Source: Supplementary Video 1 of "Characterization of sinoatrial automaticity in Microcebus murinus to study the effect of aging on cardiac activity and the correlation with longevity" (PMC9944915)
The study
The authors characterise heart rate and pacemaker activity in the gray mouse lemur (GML), a small primate, from whole animals to single sinoatrial node (SAN) cells, and compare it with rodents.

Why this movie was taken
It is part of the optical mapping of membrane voltage in isolated atrial preparations (SAN plus right and left atria, ventricles removed) from aged animals. Mouse (C57BL/6, 24 months in these experiments) is above, GML below; in each, right atrium on the left, left atrium on the right, SAN in the centre. Tissue was loaded with the voltage dye Di-4-ANEPPS, with blebbistatin to stop contraction, at 34–36 °C. Green to red shows intensity of depolarization (arbitrary fluorescence units) over a grey image of the tissue. No drug stimulation is stated for this movie. Coloured squares P0, P1, P3, P4 and the word "mask" are overlay labels the paper does not explain. Printed clock 2.923 to 3.065 s, 1 ms per frame. Scale bar 10 mm.

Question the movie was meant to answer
Where and when does depolarization appear in each preparation, and how does its distribution change over time?

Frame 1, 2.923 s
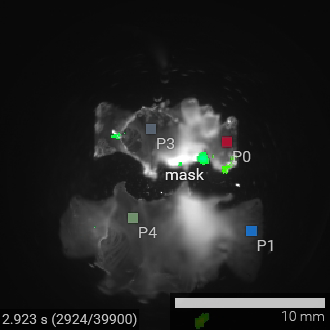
Two spontaneously beating atrial sheets, the aged mouse's above and the gray mouse lemur's (GML) below, each keep the sinoatrial node (SAN) between right and left atria. In mammalian hearts generally, SAN cells depolarize slowly between beats through HCN "funny" current, calcium channels and sodium-calcium exchange driven by calcium release. On reaching threshold they fire, and gap junctions pass the impulse to atrial muscle, where fast sodium current carries it across both atria within milliseconds to tens of milliseconds. Di-4-ANEPPS reports membrane voltage, while blebbistatin uncouples contraction so that movement does not mimic it. With no drug stimulation stated, the recording should show where each node's own rhythm emerges and how the two atria follow.

Both preparations now appear to be at rest, between activations. The GML node and atria carry no depolarization signal beyond a doubtful speck in the right atrium. In the mouse, the patches at the right atrial border, along the lower margin of the central tissue and beside the left atrium, like the GML speck, fall below the low end of the stated depolarization scale. They therefore probably mark negative-going signal or baseline error, not depolarized cells. Only a faint rim on the left atrial edge sits just above the display cutoff, and could be late recovery from an earlier beat or noise. The grey brightness reflects baseline fluorescence, not voltage.

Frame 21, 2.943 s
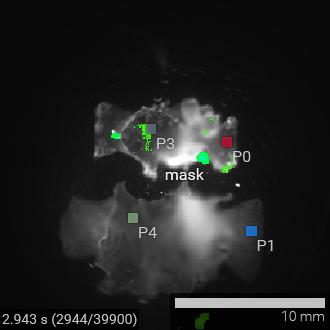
The aged mouse's pacemaker region is starting a new beat. For most of the interval the central tissue stays electrically quiet, then at about 2.940 s a few points depolarize between the atria, and within 3 ms they become a narrow band about 1.7 mm long. This band fits the elongated SAN of other mouse preparations, where pacemaker cells lie between the venae cavae beside the crista terminalis (PMC6698704). Nodal cells there have probably reached threshold, with L-type calcium current driving their upstroke.

The band fills in faster than the slow cell-to-cell conduction typical of nodal tissue. Many coupled cells may therefore be crossing threshold, or the display cutoff, almost together; early recruitment of faster-conducting atrial muscle is also possible. Most mouse atrial muscle remains silent, so the impulse has not yet visibly spread.

The GML stays at rest, having lost its single speck. The mouse's faint left atrial rim and its below-scale patches hardly change as the band appears, so they are not part of how this beat starts.

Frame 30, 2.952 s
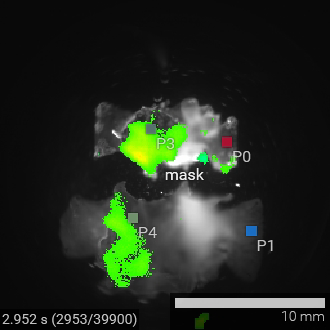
The aged mouse's impulse is leaving the band where it began and recruiting the surrounding tissue. Depolarization fills the lower intercaval region within about 2 ms, then widens toward both atria. From about 2.949 s it includes a patch near the left atrial side, which quickly joins the main area, now about 4.5 mm wide. Signal is strongest below the starting band, probably because coupled atrial muscle there is further into its sodium-driven upstroke, although dye signal amplitude also varies between tissues. Most of both outer atria remain silent.

The GML now starts its own beat. Points appear at a lower site at 2.946 s and beside P4 at 2.947 s; both enlarge and merge into a sinuous strip about 6 mm long near the right atrial border. Two nodal exit pathways, described in dog and human hearts, could explain this, as could one elongated pacemaker region crossing the display cutoff unevenly. The separate preparations presumably fire independently, so their roughly 6 ms offset is not conduction time.

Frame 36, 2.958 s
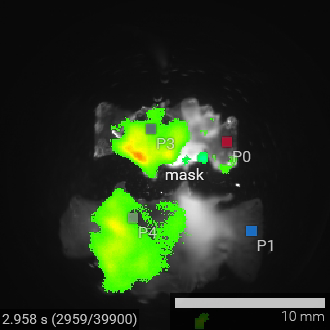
The GML impulse is now spreading from its starting strip into neighbouring atrial tissue, while signal over those first cells keeps rising. The strip broadens from about 3 to over 5 mm, reaching into the right atrium and toward the left, and its earliest region next to P4 strengthens most. From about 2.954 s, scattered points appear ahead of the front on the left-atrial side. They grow into a patch that joins the main area along its lower side by 2.958 s, leaving a quiet pocket beside P4. The impulse may be skirting poorly excitable tissue, as described on the septal side of the node in other mammals. A deeper route surfacing there, or weak dye signal in the pocket, could also explain it.

The mouse advances more slowly, by about 0.5 mm toward the right atrium and very little toward the left. Its lower core reaches the strongest depolarization yet. That does not require each cell to be still in its upstroke: in rabbit ventricle, blurring across depth stretched cellular upstrokes of 1 to 3 ms into optical ones of 10 to 14 ms (PMC4400155). Both outer left atria remain unactivated.

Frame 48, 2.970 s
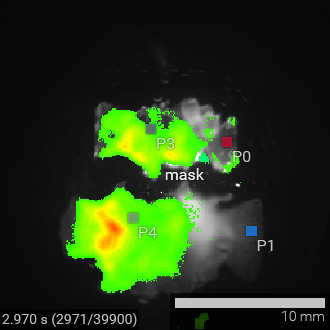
The GML impulse is now activating most of its right atrium. The front moves about 1.5 mm outward in 12 ms, roughly 0.13 m/s, which is slow beside the 0.27 m/s measured across mouse preparations elsewhere (PMC6698704); oblique or poorly coupled bundles could explain it. The right-atrial side of P4 keeps strengthening until about 2.968 s. The quiet pocket beside P4 shrinks inward and closes by about 2.966 s, so its cells are excitable. Its signal stays under half that of its neighbours, so weak signal reaching the display cutoff late fits at least as well as slow conduction. Toward the left atrium the front gains under 1 mm, with scattered points ahead, perhaps because few muscle bundles connect the atria there.

The mouse fills much of its right atrium by about 2.964 s, then pushes roughly 1 mm into the tissue at the left atrial junction. The impulse takes about 17 ms (2.951 to 2.968 s) to cross 0.8 mm there, so much of the delay is concentrated at this entrance, probably a narrow or weakly coupled passage. The mouse core weakens meanwhile, and gaps widen above P3, so early-activated cells are probably repolarizing as outward potassium currents overtake inward current. The left atrial rim now grows, so it may be late activation rather than noise.

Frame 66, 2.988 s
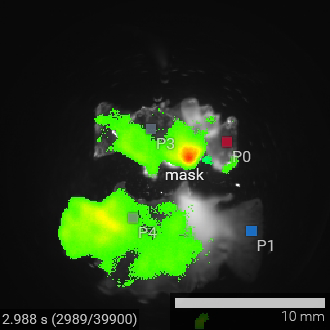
Both beats are passing from activation into recovery, but not evenly. In the GML, the impulse completes its spread to the outer right atrium by about 2.979 s, while the strongly depolarized right-atrial core fades steadily. Gaps open beside P4 and along the lower right-atrial border from about 2.976 s, as potassium currents probably begin repolarizing those cells. The gap beside P4 is the pocket that filled late; its cells peaked at about 2.970 s together with their neighbours, so a small signal near the display cutoff, not slow conduction, best explains both its late filling and early loss. Toward the left atrium the lower front creeps under 1 mm. Above it a sparse patch rises in the bright tissue between the atria, peaks near 2.978 s and is gone by 2.986 s without advancing. It could be weakly reported muscle of an interatrial bundle, or light scattered from active tissue beside it.

The mouse right atrium and the tissue around P3 keep repolarizing, yet a spot about 1 mm wide near the left atrial junction strengthens until about 2.979–2.985 s, then weakens. Late-activated muscle is likely; its rise over several milliseconds could blend signals from cells at different depths. The left atrial rim swells and shrinks at almost the same time, so it may be light or passive current from this spot as easily as activation, and P0 stays silent.

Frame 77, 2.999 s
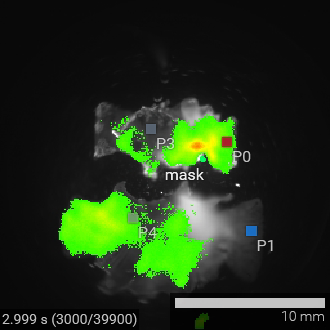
The aged mouse's impulse now crosses into its left atrium while its right atrium recovers. It first waits at the outer side of the junction: that muscle was active by about 2.972 s, yet tissue less than 0.5 mm beyond depolarizes only at 2.991 to 2.996 s. The front then covers about 2 mm quickly, reaching P0 at about 2.997 s and most of the outer lobe by 2.999 s, nearly 60 ms after this beat began. The delay is therefore concentrated at the junction rather than spread along the muscle, as expected where few cells must excite many across a narrow bridge. Dissection or ageing could both thin such a bridge; in other mouse preparations, cutting Bachmann's bundle delayed the left atrium (PMC13314122). The junction's peak first fades, then strengthens again nearer P0, so freshly recruited muscle is probably entering its upstroke as earlier cells repolarize. The lower left atrial rim fades before this front arrives, so real activation there looks doubtful; scattered light or passive depolarization fits better.

Repolarization separates mouse right from left atrial signal by about 2.993 s and hollows out the right atrium. In the GML, recovery widens the gap beside P4 and clears the lower right-atrial border, while the lower central tissue still recruits a small downward tip. P1 stays silent, with no visible left atrial activation yet.

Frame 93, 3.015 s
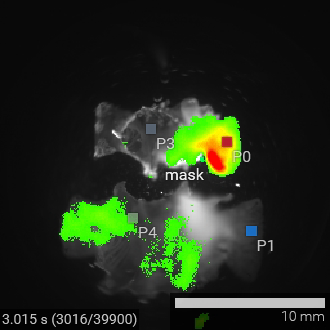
The aged mouse's left atrium now reaches its strongest depolarization as its right atrium finishes recovering. The peak moves from the junction into the lower outer lobe, where signal climbs until about 3.010 s, while the front gains only about 0.4 mm beyond P0. A single atrial cell's sodium-driven upstroke usually lasts a few milliseconds at most. This lobe climbs over roughly 14 ms, much as the right atrium and junction did, so optical blending of cells activated at different times and depths is the likelier cause than anything special to this lobe. By 3.015 s the junction weakens first, as expected if cells repolarize roughly in the order they were activated. Only specks remain in the mouse right atrium.

GML repolarization continues more gradually. The right-atrial signal shrinks from its borders and opens a small central gap from about 3.010 s, and the central tissue breaks up, with its late-recruited lower tip lasting longest. The GML right-atrial core outlasts the mouse's, possibly reflecting longer action potentials. Much of the rest stays above the display cutoff for a similar time in both, so the difference is modest. P1 remains silent, so interatrial block, damaged muscle or weak dye signal are all possible.

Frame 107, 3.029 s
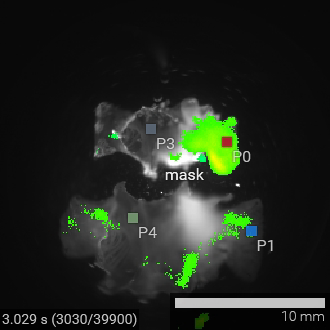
The GML impulse is now reaching its left atrium, roughly 80 ms after this beat began and just as its right atrium finishes recovering. A few points depolarize near P1 by 3.027 s, and within 2 ms they become a patch about 1.8 mm wide beside it. This makes complete interatrial block, which I considered earlier, unlikely; severe conduction delay fits better. No new muscle has visibly activated since the lower central strip finished filling at about 3.003 s, so the impulse spent over 20 ms where the dye does not report it. Sparse points link the patch to that strip, hinting at a route through few muscle bridges, but they appear too nearly together to show direction. Part of the path may be deep or poorly reported by the dye.

Potassium currents are probably completing GML right-atrial repolarization: the central gap widens until only islands remain, while the lower strip persists. The mouse left atrium is also repolarizing, with its junction receding about 1 mm and its lower outer lobe fading last. Below-scale specks return at the mouse right atrial border once that tissue has recovered, so they mark the resting state there rather than depolarization.

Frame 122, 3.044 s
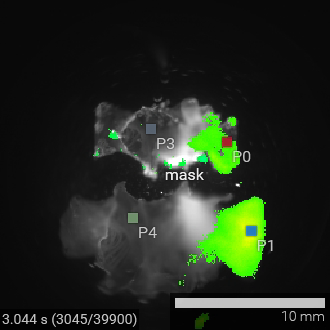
The GML left atrium now activates as one well-coupled sheet. From its inner upper part the impulse reaches P1 by about 3.031 s, roughly 85 ms after this beat began, then sweeps down through the lower lobe to fill most of the atrium by 3.037 s. That front covers about 2.5 mm in 8 ms (0.3 m/s); timed by half-rise instead of first visible signal, it is nearer 0.7 m/s. Either matches or exceeds the 0.27 m/s measured across mouse preparations elsewhere (PMC6698704). The muscle therefore conducts well, and the long delay probably arises mainly at the connections between atria. Signal near P1 keeps strengthening until at least 3.041 s, probably as layers activated at different times add together.

Because the lower lobe fills after the upper part, the lower-strip route I suggested looks less certain; an upper or deep bridge is also possible.

The last GML right-atrial islands disappear by about 3.041 s and the lower strip breaks up, completing recovery there. The mouse left atrium is also repolarizing: its junction recedes, its lobe weakens, and a gap opens beside P0.

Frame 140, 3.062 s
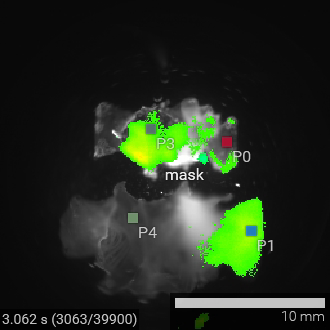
The aged mouse's pacemaker region has fired again, about 110 ms after its previous beat. Points depolarize beside P3 at about 3.050 s and form a strip by 3.053 s, then the impulse recruits tissue below it and toward the right atrium. A separate patch on the left-atrial side appears by 3.058 s and merges by 3.060 s, making an area about 4.6 mm wide at 3.062 s. Across this early-activated tissue each place repeats its previous onset 109 to 111 ms later, which favours a stable pacemaker site and exit route, with funny current and calcium cycling probably setting the interval.

Because interatrial delay uses over half this cycle, the mouse left atrium still has scattered junctional signal and a lower rim when the node fires. The below-scale specks at the mouse right atrial border vanish as nearby tissue activates, as expected if depolarization lifts those cells off their resting level.

The GML left atrium begins repolarizing: signal near P1 weakens and its inner upper edge, activated early, recedes. Its node stays silent, so its cycle exceeds roughly 115 ms.

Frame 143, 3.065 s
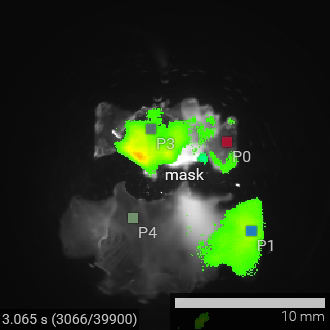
The aged mouse's impulse is still spreading from its starting region, repeating its last beat about 110 ms later. Signal over early-recruited atrial muscle below P3 keeps rising, and a second, weaker peak appears toward the left atrium, probably as upstrokes at slightly different times and depths add together. The front gains about 0.3 mm toward the right atrium (roughly 0.1 m/s) and less toward the left, while late tissue above and beside P3 fills in. Such slow advance could reflect poor coupling or oblique spread through the wall, or cells gradually crossing the display cutoff.

Junctional signal and the lower left-atrial rim change little, and P0 stays silent, so the new impulse has not visibly crossed. This rim lies where the faint on-scale rim lay before the first beat, so that earlier rim may have been the tail of left-atrial recovery.

The GML left atrium remains depolarized. Signal near P1 has weakened only slightly since its peak, and the lower inner margin regains about 0.3 mm, which could be late recruitment or flicker at the cutoff. Slow repolarization after late activation fits. Its node has not refired after nearly 120 ms.

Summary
Each sinoatrial node paces its own atria. Membrane currents and calcium cycling are known to bring nodal cells to threshold, and gap junctions then pass the impulse to atrial muscle. The aged mouse begins at about 2.940 s as a band between the atria. It recruits lower central tissue by 2.952 s and much of the right atrium by 2.964 s, then reaches P0 in the left atrium at about 2.997 s after two pauses of about 17 to 24 ms, one on entering the left atrial junction and one on leaving it. Its right atrium is largely recovered by 3.015 s, while its left atrium peaks near 3.010 s. The same central site fires again at about 3.050 s, a cycle of 110 ms.

The GML begins at 2.946–2.947 s at two sites that merge into a strip, and activates the outer right atrium by about 2.979 s. Its left atrium starts near P1 at about 3.027 s, as the right atrium finishes recovering, and mostly fills by 3.037 s. That left atrium remains depolarized at 3.065 s, and the GML node has not refired after nearly 120 ms. Recovery in each region probably reflects potassium currents.

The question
The movie answers this partly. Both preparations depolarize first in central tissue near the right atrium, then in the right atrium, and much later in the left (2.958, 2.999 and 3.029 s). Left-atrial muscle by P0 follows mouse onset by nearly 60 ms, and muscle near P1 follows GML onset by about 80 ms; by 3.065 s GML signal is essentially left-atrial. The mouse repeats its early spread at 3.065 s, but the GML shows one beat only. Peak times show the same late left atria, so the order does not depend on the display cutoff. The exact pacemaker site and the route between atria remain unclear, because the cutoff, dye strength and signal from different depths blur onset. Several mouse patches visible at rest lie below the depolarization scale and should not be read as active tissue. One animal each cannot support a species comparison.

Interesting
Once the GML left atrium starts, it fills within about 10 ms, despite the 80 ms wait. The mouse shows the same contrast more clearly: its lobe fills in about 10 ms, but the impulse waits about 20 ms to cross less than 0.5 mm at the junction. Slow conduction across few muscle bridges is my favoured reading (moderate confidence). Cutting Bachmann's bundle delayed the left atrium in other mouse preparations (PMC13314122), so dissection damage is possible. In the GML an independent left-atrial focus could look similar. Pacing each atrium, many-beat recordings and histology of the bridges would separate these.

The mouse left atrium may not keep fixed timing with its node. It is nearly silent at 2.923 s, 17 ms before one beat, yet broadly depolarized at 3.033 s, 17 ms before the next. It still carried more signal 56 ms after P0 activated than it did at 2.923 s. With the same crossing time and recovery, the node would have fired at about 2.810 s or earlier, an interval of at least 130 ms before a 110 ms one. A quicker crossing, a weaker response or a missed left-atrial beat are alternatives. I am confident of the mismatch, not its cause; long P3 and P0 traces would test for variable or failed conduction.

The GML's two early sites, about 3 mm apart and 1 ms apart in onset, could be separate nodal exits or one long pacemaker (low confidence). Rat and human right atria do hold superior and inferior pacemakers (PMC7770336), but two independent ones would rarely fire so nearly together. Unthresholded upstroke maps registered to HCN4 and connexin staining could distinguish these.

